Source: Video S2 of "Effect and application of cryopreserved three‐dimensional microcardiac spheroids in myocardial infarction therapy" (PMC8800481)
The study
The authors make heart muscle cells (cardiomyocytes) from human pluripotent stem cells, look for a surface protein that could be used to purify them, and test single cells and small cell aggregates for storage and for transplantation into infarcted rat hearts.

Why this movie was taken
It belongs to the set (S2–S4) cited for the step in which individual cardiomyocytes were used for a single-cell array. The green channel suggests cells from the NKX2.5 eGFP/w human embryonic stem cell reporter line, in which GFP (green) reports expression of the cardiac progenitor gene NKX2.5; GFP-positive cells of this line were collected by hand. The file caption gives only the number, so the exact cell line and procedure shown are not certain. One panel: a green, circular microscope field, cut off at top and bottom, on black. No clock, scale bar or label is visible in the frames supplied; frame interval and magnification are not given.

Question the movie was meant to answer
Where is green signal found in the field, and does its number, position, shape or brightness change during the clip?

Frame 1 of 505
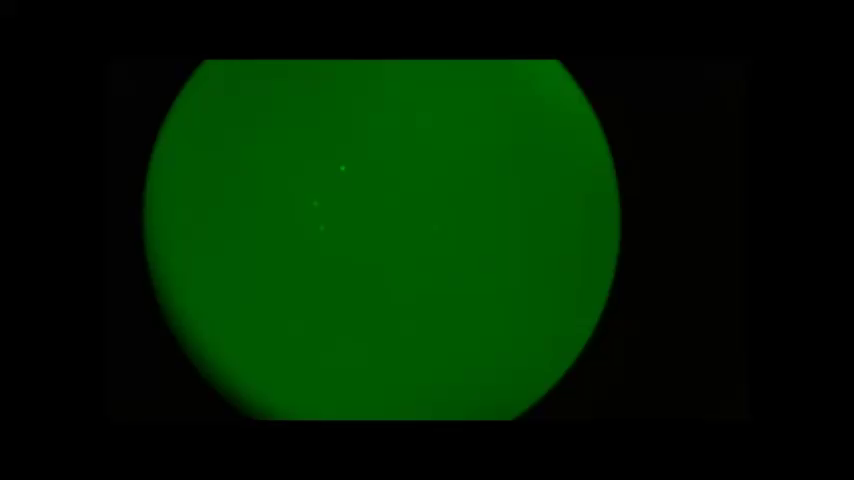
The system is probably a sparse suspension of heart muscle cells made from human pluripotent stem cells and separated into single cells for an array. In the NKX2.5 eGFP/w line, GFP coding sequence sits at one NKX2.5 allele, so a cell that activates this cardiac transcription factor gene also makes GFP, while the other allele still supplies NKX2.5. GFP is stable and builds up over hours to days, so its brightness records past as well as current promoter activity, and it marks cardiac commitment rather than contraction or maturity. Once enzymes cut their junctions and matrix contacts, cardiomyocytes typically round up and can be picked individually by GFP.

Here three small, separate points stand above the diffuse background, one clearly brighter than its two neighbours; a fourth, across the field, is barely detectable. If they are cells, they are isolated and compact, as expected after dissociation, and the brighter one may hold more GFP, though focus could also explain the difference. Fluorescent debris remains possible, since no cell outline or nucleus is resolved, and GFP-negative cells would be invisible. The even glow probably comes from medium or stray excitation light. The clip can now test whether these sources stay put, drift, are collected or fade.

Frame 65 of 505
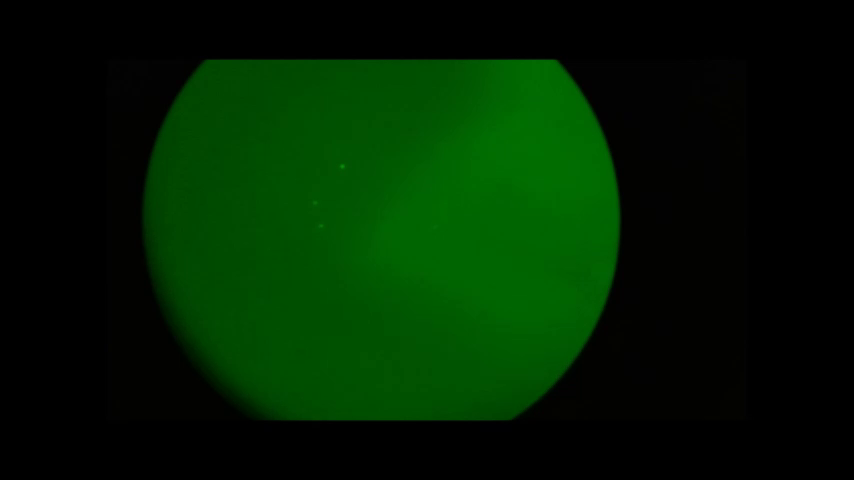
The cells, if that is what these points are, have probably settled on the dish floor. All four keep their spacing, and the one bright source stays about twice as bright as its two neighbours, while a broad, tapered glow advances close to them, withdraws to the edge and then returns on a different line. Suspended cells would be expected to swirl in the disturbed liquid, so "suspension" in my first note fits less well than settled or weakly attached cells.

On its first pass the glow briefly resolves into two bright wall lines around an open end, so it is most likely a pipette tip held above the cells, scattering light or autofluorescing, as expected for hand-picking by GFP. It also moves too fast to reflect NKX2.5 promoter activity, since GFP takes hours to build up. The faint fourth point persists beneath it, so it is probably a real source. No cell has been collected yet, and GFP brightness shows no lasting change beyond focus and background fluctuation.

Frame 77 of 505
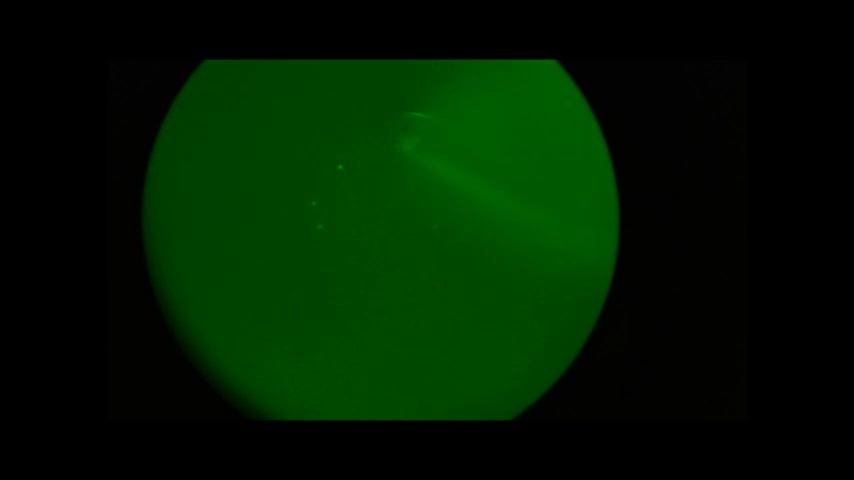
The cells stay where they settled while the hand-picking tool is lowered toward their level. The broad glow narrows into a defined open end with a bright wall edge, confirming my earlier guess of a pipette tip. It now sits near the brightest cell-like source, but none of the four has been taken up. The three clustered sources barely shift, so any flow around the tip is still too weak to carry them away. Freshly dissociated cells have lost many of their surface adhesion contacts and typically need hours to re-form firm ones, so these are probably held by gravity and weak adhesion, which gentle suction could overcome.

The three stand out better mainly because the out-of-focus haze has thinned, so this is not evidence of more GFP or higher NKX2.5 activity. The approach suggests the brightest source is the target, since strong GFP would identify a cardiac-committed cell, but the tip's next move must show this.

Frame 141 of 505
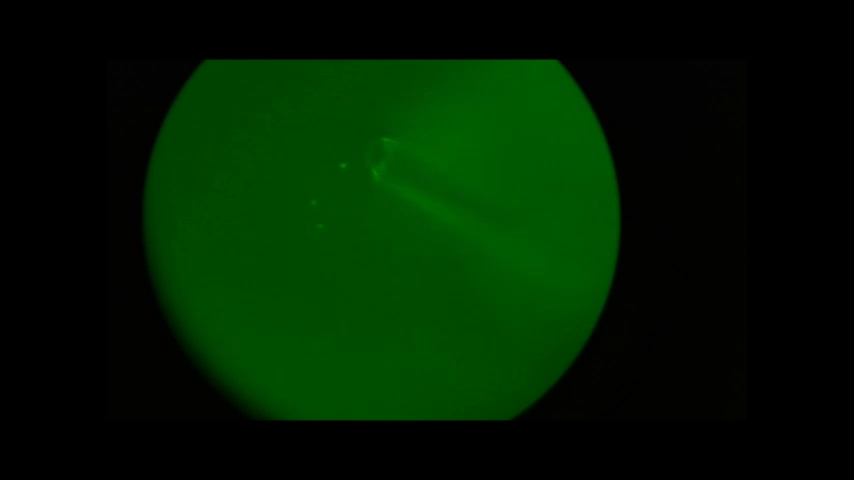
The brightest cell-like source is now the likely target, but it has not been taken up. The pipette opening comes right up to it and overlaps its edge, and the source is pushed very slightly away, so brief contact is likely; the tip then backs off. When the tip advances again, that source alone shifts toward the opening by more than its own width and then settles partway back, while its two neighbours keep their places. The source moves against the tip's direction of travel, so gentle suction at the mouth explains the shift better than pushing or liquid dragged along by the tip. A firmly spread cardiomyocyte, anchored through integrins, would be expected to resist such weak flow, so the shift fits a rounded, recently dissociated cell, though loose debris would move too.

The sources look slightly softer while the tip's rim sharpens, probably because focus was raised to a tip still above the floor. The faint fourth source dims for the same likely reason but can still be detected. Neither change indicates loss of GFP or NKX2.5 activity.

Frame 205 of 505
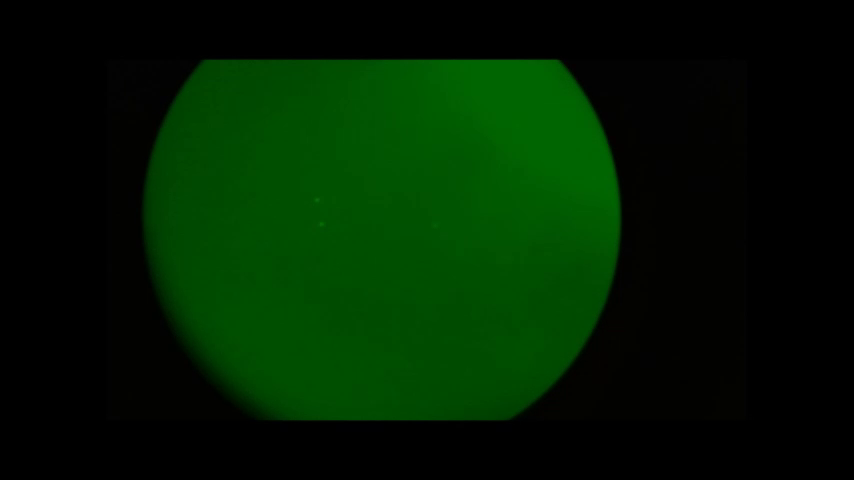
The brightest cell-like source has been collected. The pipette is brought to its edge and makes only small adjustments, while the source travels several of its own widths to the mouth, crosses the rim and appears as a single compact point inside the bore. Within a few more frames it is streaked along the shaft and lost from view, so inflowing liquid first drew it in and then carried it quickly up the pipette. This confirms that it was the target and only loosely held, as expected for a rounded cell whose adhesion contacts were cut during dissociation, though a loose fluorescent particle would behave the same way.

Its two neighbours keep their places during uptake, probably because suction weakens steeply with distance from the mouth, which lets one GFP-positive cell be taken without the others. They shift together only slightly as the tip later lifts. The source enters without visibly breaking up, but this does not show that its membrane is intact or that it is viable.

The tip then withdraws, probably with the cell inside, leaving the two neighbours and the faint fourth source, which stands out more clearly again as focus returns to the floor. The missing signal therefore reflects removal, not bleaching or loss of NKX2.5 activity.

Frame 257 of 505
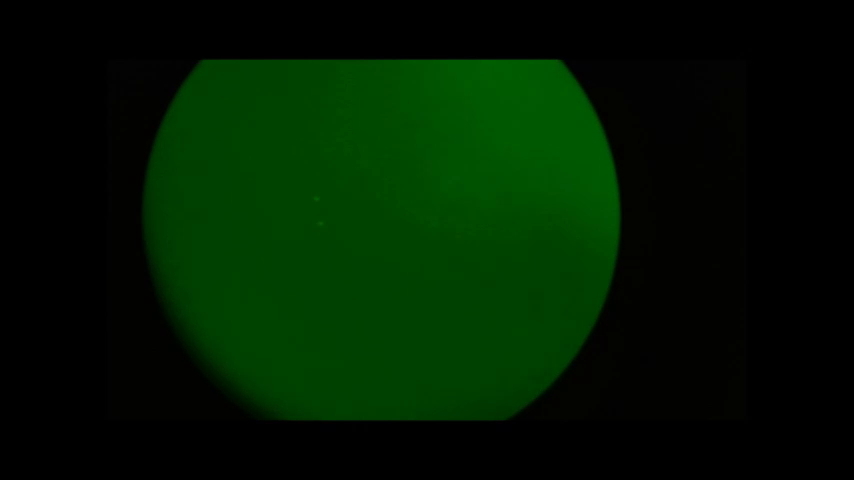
The two remaining cell-like sources stay where they settled, and the collected one does not reappear on the floor. That supports removal over bleaching, since its neighbours under the same excitation still show GFP-like signal. They also keep their spacing, so the earlier suction has left them in place. Gravity and weak adhesion would be enough to hold rounded cells in such still liquid, so this stability does not show that they have re-formed firm integrin contacts.

The whole field darkens by about a seventh, and the pipette's glow at its edge darkens along with it without standing out any less, so the tip need not have moved farther away; less stray light or a changed exposure would do this. The two sources keep the same brightness above their surroundings, so they show no loss of GFP. The faint fourth source stays weak but detectable to the end, and nothing is seen to collect it. No change in NKX2.5 activity can be inferred.

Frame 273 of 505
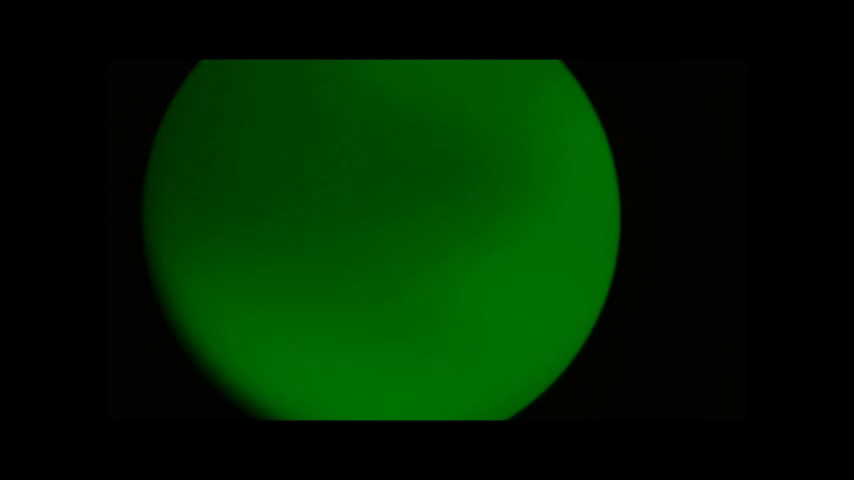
The two remaining cell-like sources are carried sideways and out of focus together, rather than losing their GFP. They hold their places at first, then both jump in the same direction by slightly more than the distance between them, keeping their spacing while each spreads into a broad, faint blur, and they can no longer be found a few frames later. Bleaching would fade them in place, and leakage of GFP through damaged membranes would not move two separate cells in step. Local suction is also unlikely, since the tip never comes back to them.

Because the sources shift as a pair while the pipette's glow stays roughly where it was, the dish has most likely been moved under a raised tip and its height or the focus changed at the same time, perhaps to bring a receiving site for the collected cell into view. The broad glow that then sweeps in and brightens probably comes from a dish or well wall, or a liquid edge, scattering light. It reports nothing about NKX2.5 activity, and no release of the collected cell is visible yet.

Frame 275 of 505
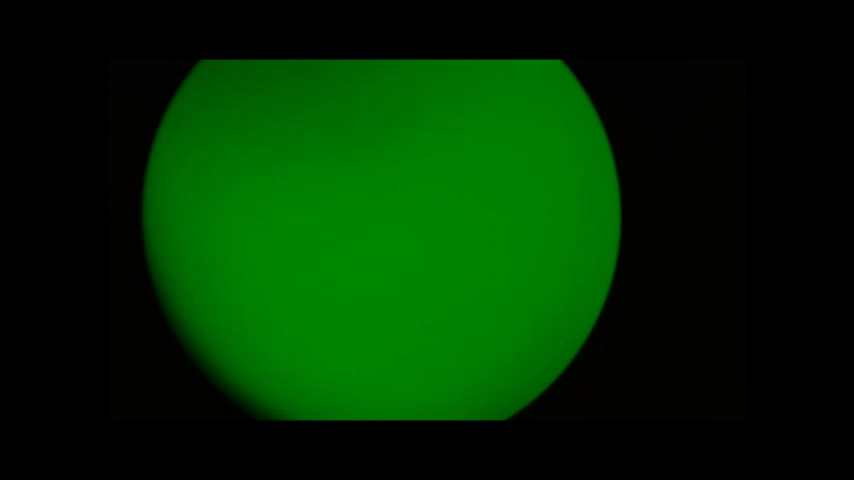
No cell-like source is visible in this interval, so it shows neither the collected cell being released nor any change in the two left behind. The diffuse glow spreads from one side until it fills nearly the whole field within two frames, far too fast for NKX2.5-driven GFP synthesis. A burst cell is also an unlikely source, because the GFP from one cell would be diluted below detection as it spread through so much medium.

The glow crosses the field as a moving gradient instead of rising evenly everywhere. This favours my earlier guess that the dish is being moved, probably bringing a scattering or autofluorescent wall, plastic or liquid edge into the light path, over a simple change of lamp or exposure. Refocusing may contribute. The bright haze would also mask weak GFP, so cells could be present but undetectable, and their absence here says nothing about survival or reporter loss.

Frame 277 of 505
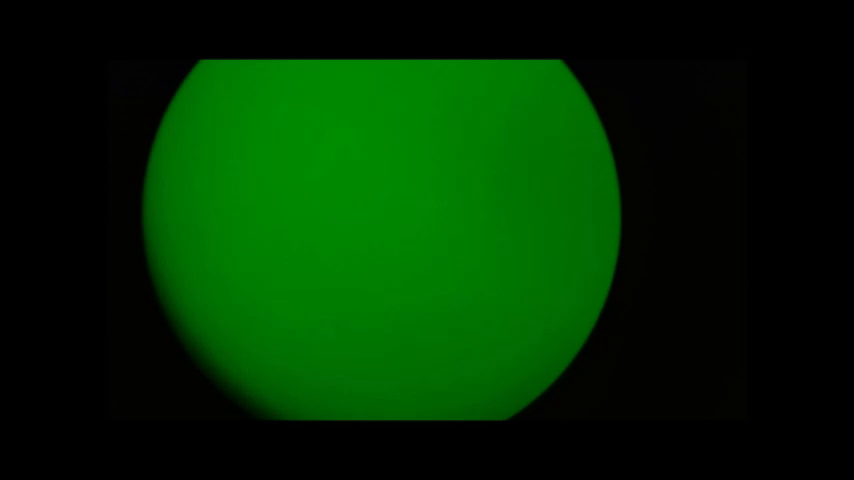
The cells remain hidden, so this interval says nothing new about the collected one or the two left behind. Only the diffuse glow changes: after one repeated video frame, its brightest part jumps across the field while the far side darkens. Because one side gains as the other loses and the overall level barely changes, the light is being redistributed rather than made, which fits a scattering or autofluorescent wall, plastic or liquid edge shifting through the light path. This supports my earlier guess of a moving dish over a lamp change. The repeated frame means the pause is not a real halt, so the movement may be smoother than it looks.

A very faint, broad patch within the brightest area lacks the compact shape of the earlier sources and appears in one frame only, so I would not call it a released cell. A defocused cell is possible, but compression is at least as likely.

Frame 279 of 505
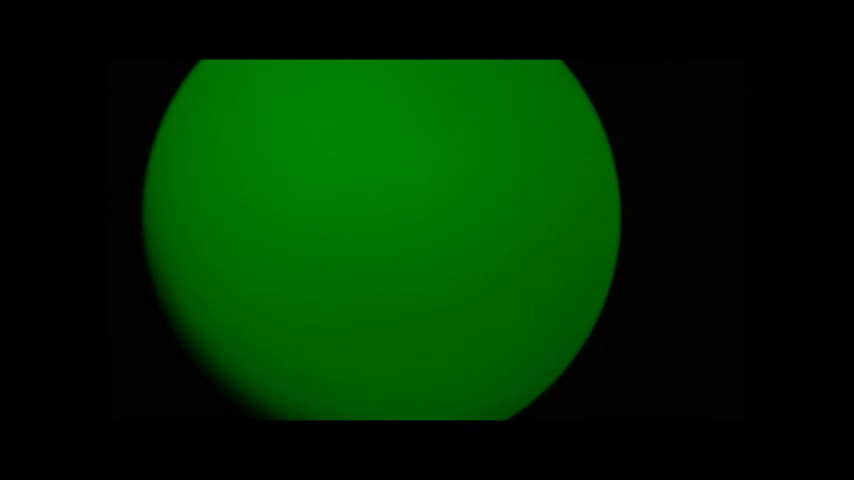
No cell becomes visible, so the fate of the collected cell and of the two left behind is still unknown. The haze that hides them begins to thin: it weakens over much of the field in one step, most strongly on the side away from its brightest part, and the next video frame merely repeats the last. No large part of the field brightens to match, so this step looks like scattered or autofluorescent light leaving the view rather than the side-to-side redistribution I described last time. A dish wall or liquid edge moving out of the light path would probably do this, though refocusing or a change in illumination could contribute.

The faint patch does not persist as a compact source when the haze dims, which weakens the case for a defocused cell. GFP turnover takes hours or longer, so this abrupt dimming cannot report falling NKX2.5 activity.

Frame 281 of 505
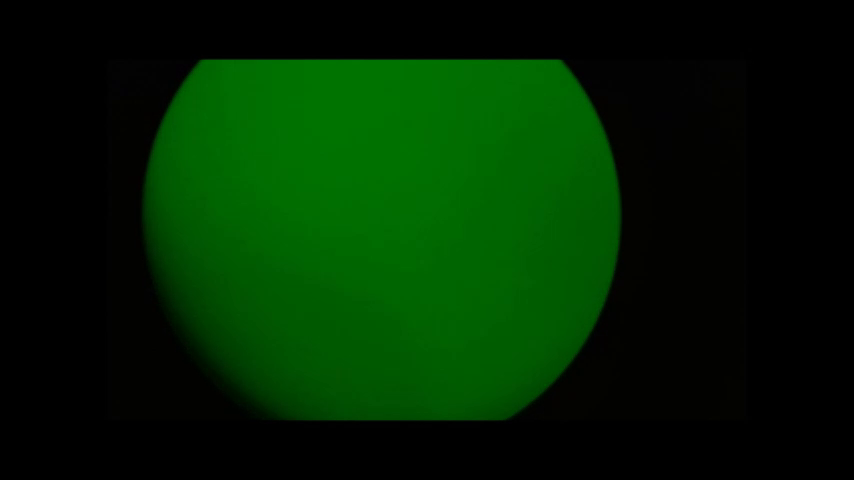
No cell-like source has reappeared, so this interval still cannot show whether the collected cell was released or how the two left behind have fared. The haze continues to thin. It weakens across the whole field in one frame, more on one lateral half than the other, including its brightest part, and then changes only a little in the next. A second drop in the same direction supports scattered or autofluorescent light progressively leaving the view, probably as the dish or a liquid edge moves on or focus changes. Two cells' worth of GFP could not account for light this broad, and protein turnover is far too slow for this drop, so it says nothing about NKX2.5 activity.

Less haze should make weak GFP easier to detect, but the absence of a compact point could still mean that any cells are out of focus or elsewhere. The small final change is real and not a repeated frame, so whatever is moving has probably slowed.

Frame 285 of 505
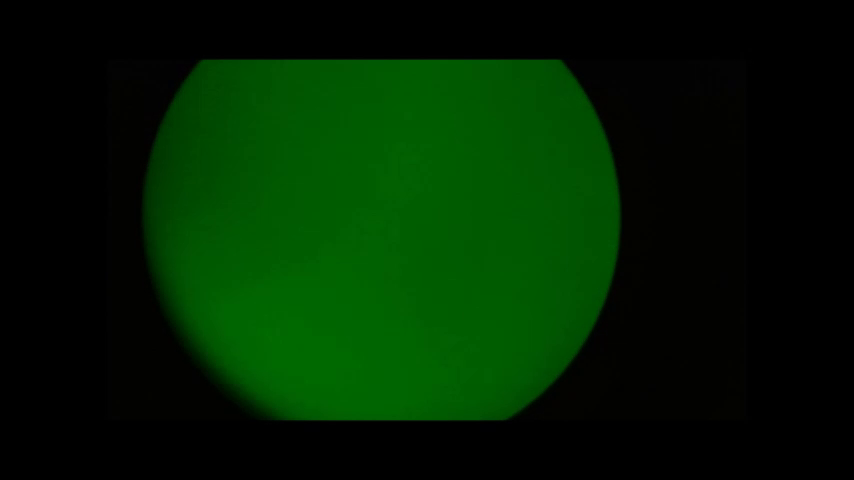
No compact cell-like source has come into view, so the collected cell has not been seen to leave the pipette and the two left behind cannot be followed. The haze still hides any weak GFP. Its brightest part first narrows and shifts slightly, then jumps to the opposite side of the field in a single frame while the side it left darkens. The field as a whole also keeps dimming, so some light is still leaving the view while the rest is redirected across it.

A dish wall, liquid edge or defocused pipette moving through the light path would probably do this. Uniform lamp dimming or refocusing alone fits less well. NKX2.5-driven GFP could not do it, because synthesis and turnover take hours and the protein stays inside intact cells. One repeated video frame just before the jump means that its apparent abruptness is uncertain.

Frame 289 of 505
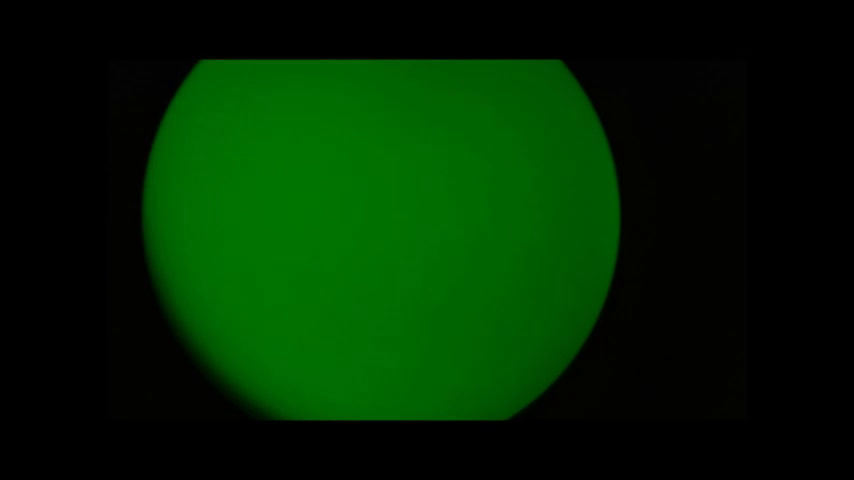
No cell-like source can be made out yet, so the collected cell and the two left behind still cannot be followed. The haze over them thickens again. Its brightest part spreads inward from the edge it had just reached until most of the field is brighter, in two clear steps separated by a near-identical pair of frames, then a smaller rise. No region darkens enough to balance this gain, so more scattered or autofluorescent light is now entering the view, not just being redirected.

The advancing gradient still fits a dish wall, liquid edge or defocused pipette moving through the light path, with refocusing as a possible contributor. Released GFP is an unlikely source, since one cell's content would be diluted far too much to light up the field, and new NKX2.5-driven GFP would take hours to accumulate. Weak cellular GFP is now even harder to detect, so the absence of points does not indicate death or reporter loss.

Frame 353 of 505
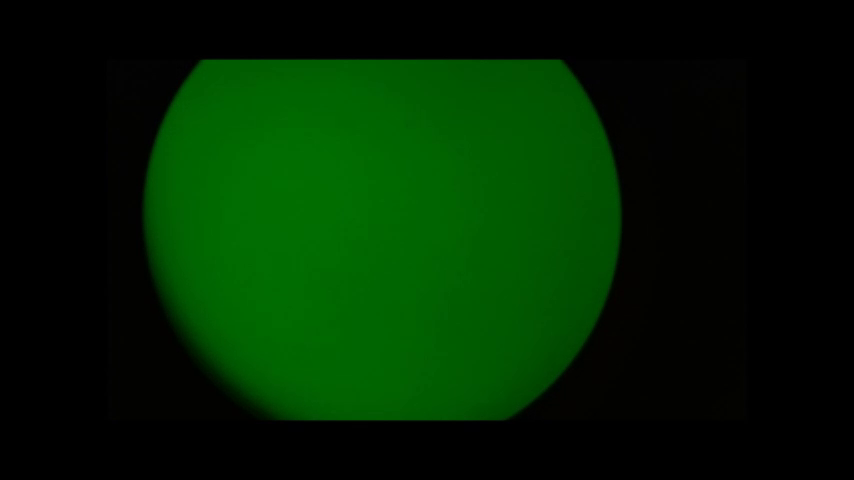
No cell-like source appears in this much longer interval, so the collected cell has not visibly been released, and the two left behind remain out of view. The abrupt shifts in the haze have stopped: its brightest region keeps roughly the same place, and its brightness holds or rises slightly before falling modestly. The dish has therefore probably come to rest, perhaps at the receiving site, with the steady glow coming from medium or plastic there. A wall or liquid edge still crossing the light path, as I suggested last time, no longer fits.

The slow dimming could reflect bleaching of autofluorescent medium components, a small change in focus or liquid depth, or camera adjustment. It cannot be read as falling NKX2.5 activity, because no GFP-positive cell is resolved. An empty receiving site would look like this, but so would one holding GFP-negative, dim or out-of-focus cells.

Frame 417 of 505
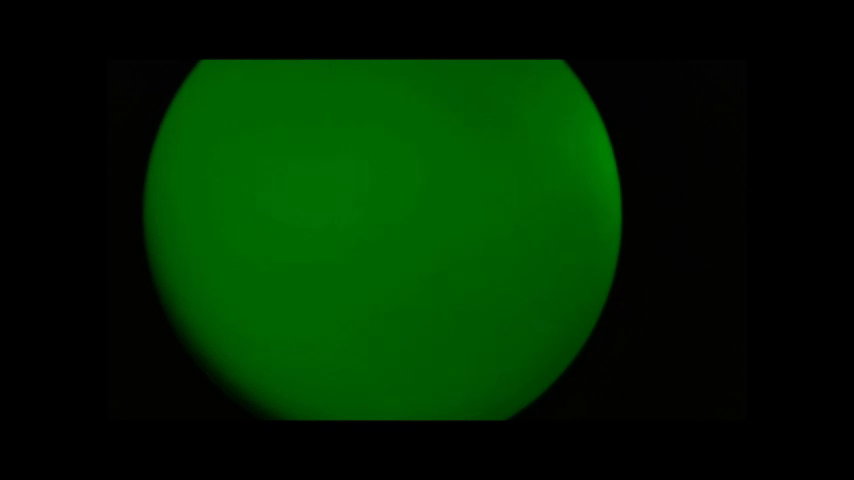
The collected cell may now be close to delivery, but its release is not yet visible. For most of this interval the view stays quiet, with the haze slightly dimmer and no cells resolved. A broad glow then appears on one side, swings across that part of the field and back, and ends more concentrated at the edge. Its size and quick movement resemble the defocused pipette seen before the pick, so the tip is probably being brought over the receiving site. NKX2.5-driven GFP synthesis is far too slow to explain it.

While the glow is inside the field, a faint elongated mark appears well ahead of it, becomes a slanted pair and then shifts back in step with the glow before both leave that region. This fits the two wall edges of a blurred open tip with the glow coming from its thicker shaft, better than a separate GFP-positive cell. A reflection remains possible. A compact source that persists after the tip withdraws would be stronger evidence of release.

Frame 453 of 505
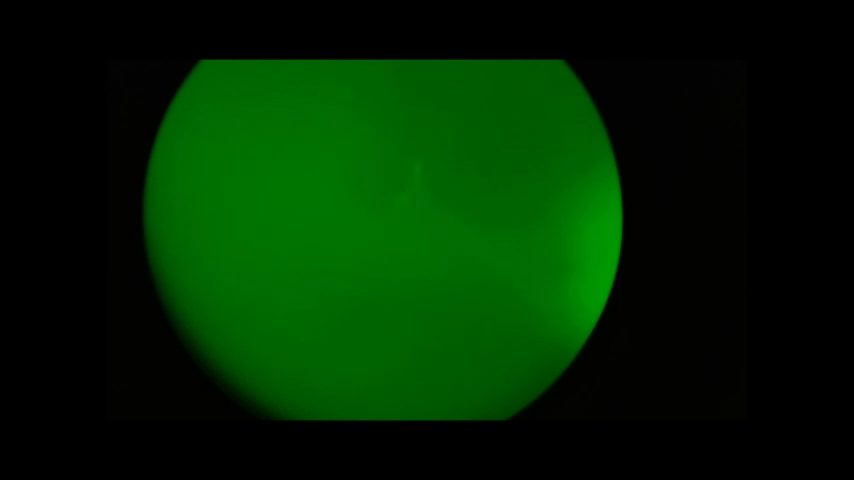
The collected cell is probably being carried to its delivery point inside the pipette, but its release is still not visible. A thin bright edge enters the field, then resolves into two short marks side by side with faint lines trailing back toward the edge glow. This fits the two wall edges of an open tip, with the glow coming from the thicker, out-of-focus shaft, and resembles the faint slanted pair seen shortly before.

The tip then advances farther and nearly stops, as would be needed to expel one cell gently. One mark becomes more compact than the other and could be a GFP-positive cell at the mouth, but the pair stays together and then blurs, so glare from the rim is at least as likely. No separate source appears beyond the opening. The brightening, merging shaft glow suggests a change in tip height, angle or focus, not NKX2.5-driven GFP synthesis.

